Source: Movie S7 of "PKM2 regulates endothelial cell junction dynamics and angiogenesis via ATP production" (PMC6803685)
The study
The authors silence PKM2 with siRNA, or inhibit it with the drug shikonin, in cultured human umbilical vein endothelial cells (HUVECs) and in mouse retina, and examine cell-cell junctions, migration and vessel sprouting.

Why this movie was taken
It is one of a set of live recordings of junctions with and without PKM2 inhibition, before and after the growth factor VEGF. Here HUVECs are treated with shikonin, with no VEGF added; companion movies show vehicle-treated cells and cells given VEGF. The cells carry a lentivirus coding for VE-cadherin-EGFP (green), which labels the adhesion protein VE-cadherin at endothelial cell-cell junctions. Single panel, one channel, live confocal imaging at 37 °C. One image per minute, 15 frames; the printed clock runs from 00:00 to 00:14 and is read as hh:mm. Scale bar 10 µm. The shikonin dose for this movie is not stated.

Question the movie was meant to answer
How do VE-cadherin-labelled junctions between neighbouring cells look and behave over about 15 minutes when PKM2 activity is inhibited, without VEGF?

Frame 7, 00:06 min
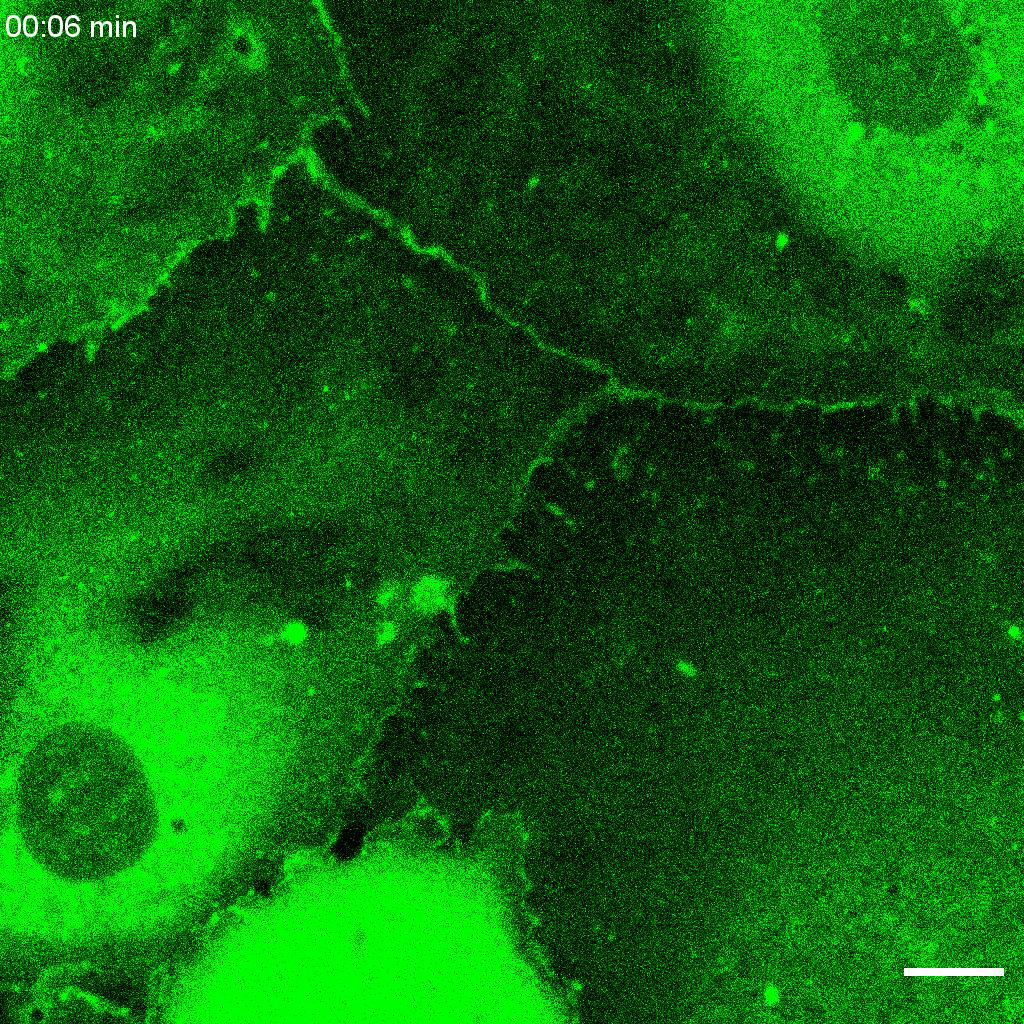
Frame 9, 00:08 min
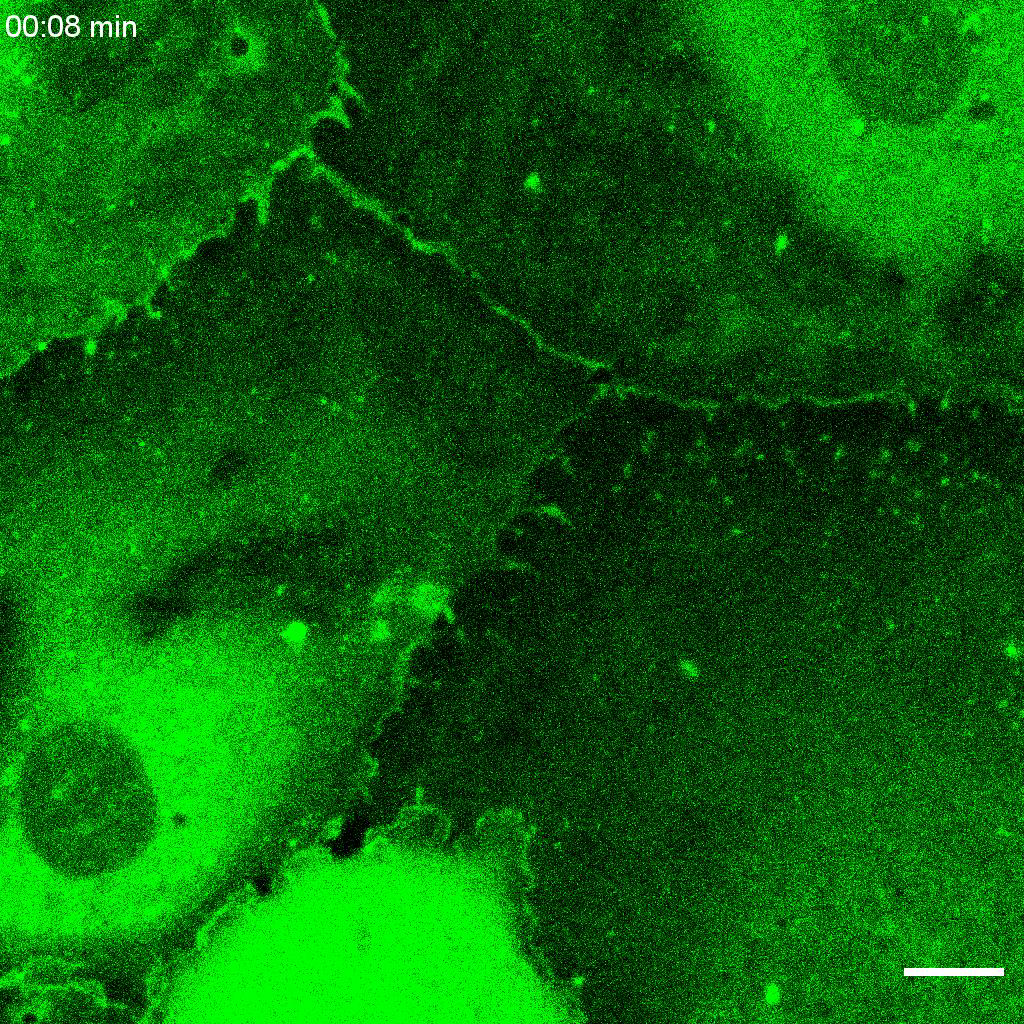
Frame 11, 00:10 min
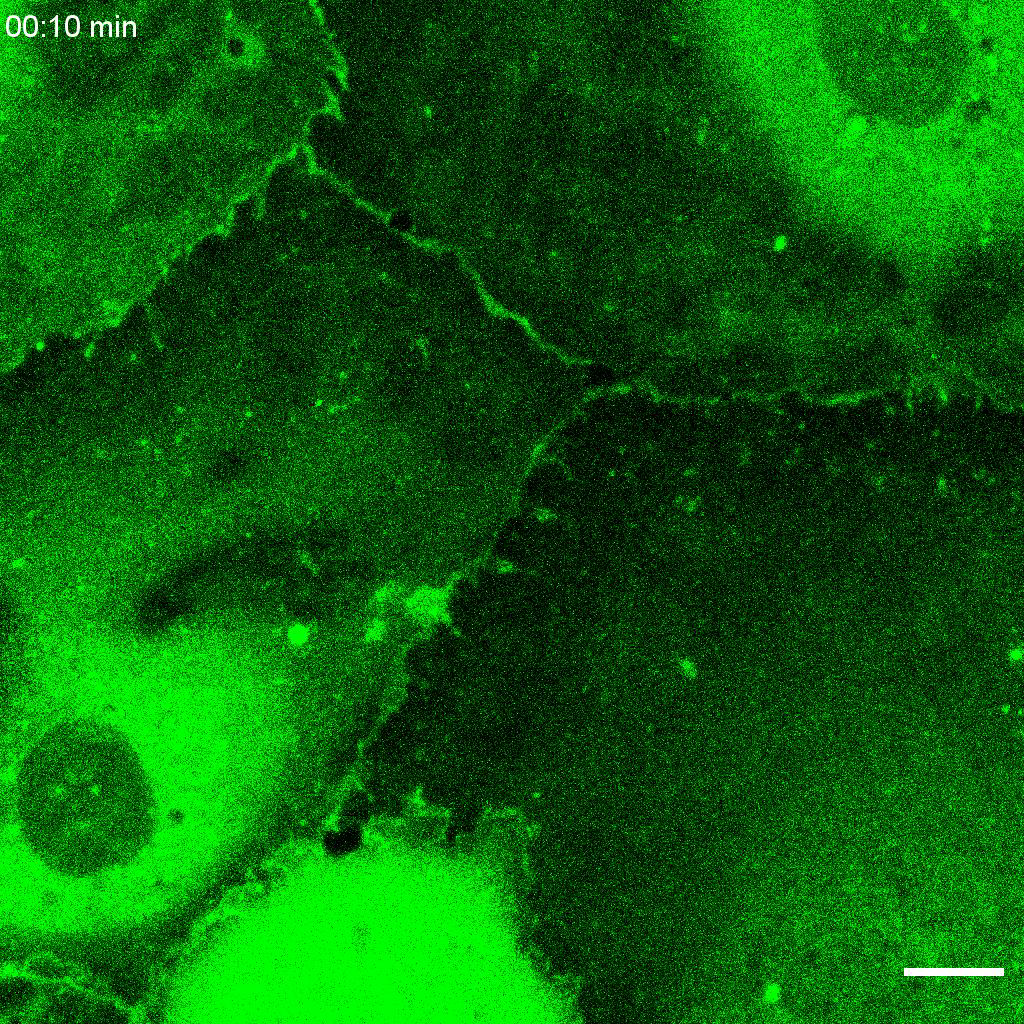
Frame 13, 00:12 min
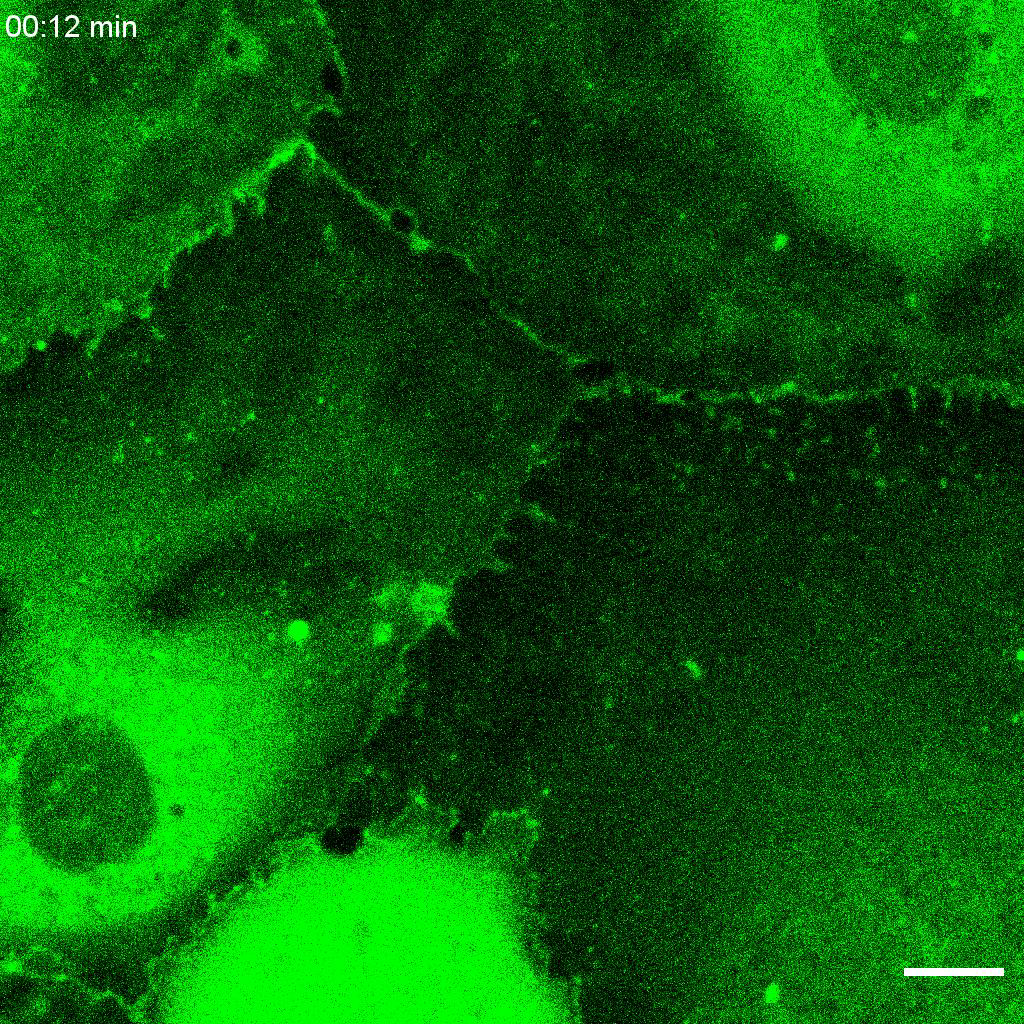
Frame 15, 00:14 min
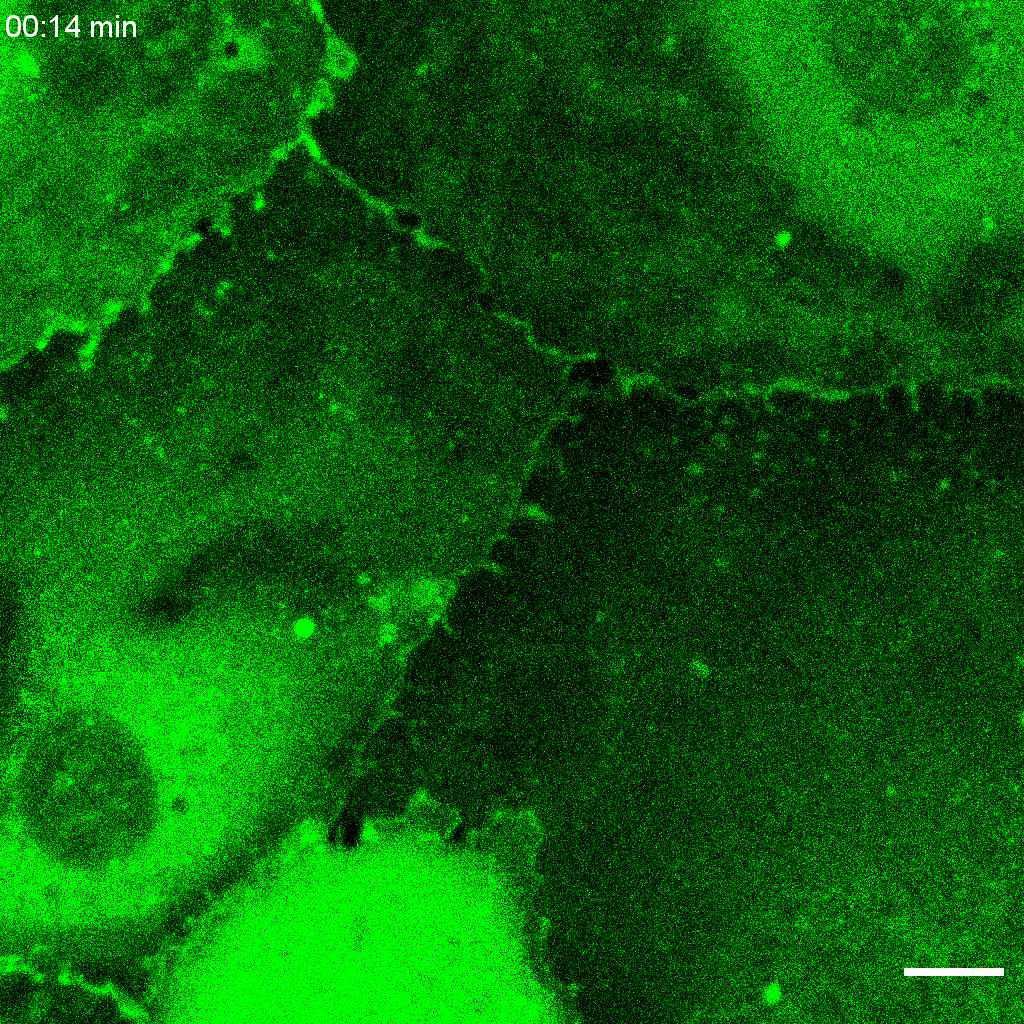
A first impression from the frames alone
Small openings spread to several separate contacts within about three minutes, after a first half with one main gap. Frames: until about 00:06 the clear openings lie beside the very bright cell. From 00:07 to 00:10 a spot opens at the central corner, a pore appears in the upper border bridge, and a round hole appears in the upper middle border. Smaller pores follow elsewhere by 00:14. Near-synchrony across contacts up to about 40 µm apart is not expected of independent local remodelling. Inference: a shared cause such as a monolayer-wide rise in contractility, progressive drug action (ATP, redox or other shikonin targets), or light damage. A slow focus drift toward a plane where thin gaps resolve better is the main competing explanation.

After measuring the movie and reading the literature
Small cell-cell gaps accumulate, with vehicle too
In one field of drug-treated blood-vessel cells, three real holes opened at separate contacts in the second half of a 14-minute movie, but the one vehicle-treated field filmed the same way also gained holes, so these movies show neither a drug-specific step nor a synchronised trigger.

Endothelial cells in a sheet are held together by VE-cadherin, and small holes at their contacts are potential leaks. The first reader saw holes spread to several contacts of shikonin-treated cells after about seven minutes, and suggested a shared cause because they opened nearly together.

What cannot be tested comes first. There is one field per arm, no z-stack, no laser-dose control and no contractility readout, so the cause stays open.

The holes are there: 3 of 3 named sites opened. The central three-cell corner darkens from 00:07 and is clearly open from 00:09; a hole appears in the upper middle border at 00:08-00:09; a pore in the left bridge shows at 00:08-00:09 and is deepest at 00:12. Signal there falls below the darkest parts of neighbouring cells. Near-black openings average 0.6 in the first seven frames and 3.0 in the last eight, and the rise survives brightness scaling. A looser contrast detector did not show a clean rise. Sharpness and nuclear brightness change slowly without a step at the onset, so focus drift is unlikely alone but not excluded.

The synchronised-trigger reading is not supported. Another gap opens at 00:05-00:06, before the supposed step, and closes by 00:10; 2 of 4 followed openings reclose; the main gap shrinks while the corner grows. Three onsets within three frames arise by chance about half the time among five random onsets. The three named sites alone give p = 0.087, but they were picked after viewing.

Vehicle Movie S5, with neither drug nor VEGF, also gains holes: by eye at separated contacts from 00:02, and at a corner at 00:07 that had a fainter spot earlier. Its very dark holes go from 3 to 13, or 10 after brightness scaling. Against this, its total dark area does not rise, its course is gradual where S7 looks more stepped, and thresholds differ between movies, so rates cannot be compared. S6 and S8 were not brightness-corrected; S9 and S10 could not be tested. The drug therefore is not needed for gaps to accumulate in this one vehicle field; whether it adds to them here is undecided.

Fig 7C already plots gap number by minute: both arms rise slowly before VEGF, shikonin more, without a step. Spontaneous gaps in VE-cadherin-GFP HUVEC sheets, favouring three-cell corners, are measured in PMC6497229, and PMC7815704 notes that lamellipodia close such gaps.

I judge these most likely ordinary gaps, some reversible, accumulating during recording. Control junctions in Fig 7D-E lose plaques and lamellipodia before VEGF, so light or handling may contribute; that is inference.

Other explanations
These can act together, so the figures do not add to 100%.
Gradual imaging or handling effect in all dishes (about 35%, compatible with the best explanation): S5 and the Fig 7D-E controls drift before VEGF, with plaques from about 5.5 to 2.2 and JAIL from about 3.5 to near 0 per 100 µm (read off the plot). Untested: no dose control; light and handling cannot be separated.
Slow focus change as sole cause (about 15%): nucleus edges soften and the nucleus box brightens slowly. Against: holes appear at different frames, flicker and close locally, and the main gap shrinks while others grow. Untested without z-stacks.
Progressive shikonin action as cause of the rise (about 15%): Fig 7C has more gaps, and a slightly steeper rise, with shikonin; S7 looks more step-like than S5. Against: S5 gains holes without drug. Dose and pre-incubation for this movie unknown.
Monolayer-wide contraction or synchronised trigger (about 7%): the three named sites alone give p = 0.087. Against: 2 of 4 openings reclose out of step. Border displacement was not measured.
Noise or compression (under 2%): disfavoured by depth and persistence.

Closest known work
Nearest: PMC6497229 (opened). VE-cadherin-GFP HUVEC monolayers on glass open gaps spontaneously, more at three-cell vertices than at borders; CD31 staining supports that they are real gaps. Differs: 3-min z-stacks, about 2 h, no PKM2 inhibition. What is left as new is only the minute-by-minute order of openings in one shikonin field.
PMC6803685 (source, passages and figures opened): same gaps, counted over time, pooled over junctions.
PMC7815704 (opened): review stating that JAIL close mediator-induced or spontaneous gaps, citing the source study; fits the closing seen here.
PMC12454053 (listing only): TNF-driven gap/JAIL cycling; a different stimulus.
PMC8718804 (listing only): blue light and PC3 cell motility; a lead for the light rival, not a test.

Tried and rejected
A local-contrast hole detector picked up dim notches between spikes; at ratio 0.42 its S7 count did not rise cleanly (14, 15, 13 in frames 1-3, 6-10 mid-movie, 15, 17, 11 at the end), and its S5 count fell (98 to 86). It was too loose to mark open gaps, so near-black thresholds were used; this choice matters and is stated as such. Automatic nucleus segmentation for focus failed; edge gradients used instead. Loose thresholds 18-25 on companion movies counted dim cytoplasm. S9/S10 not counted: dark range clipped. No per-junction-length count. Searches for light-induced endothelial gaps and for shikonin with VE-cadherin gave no direct match.

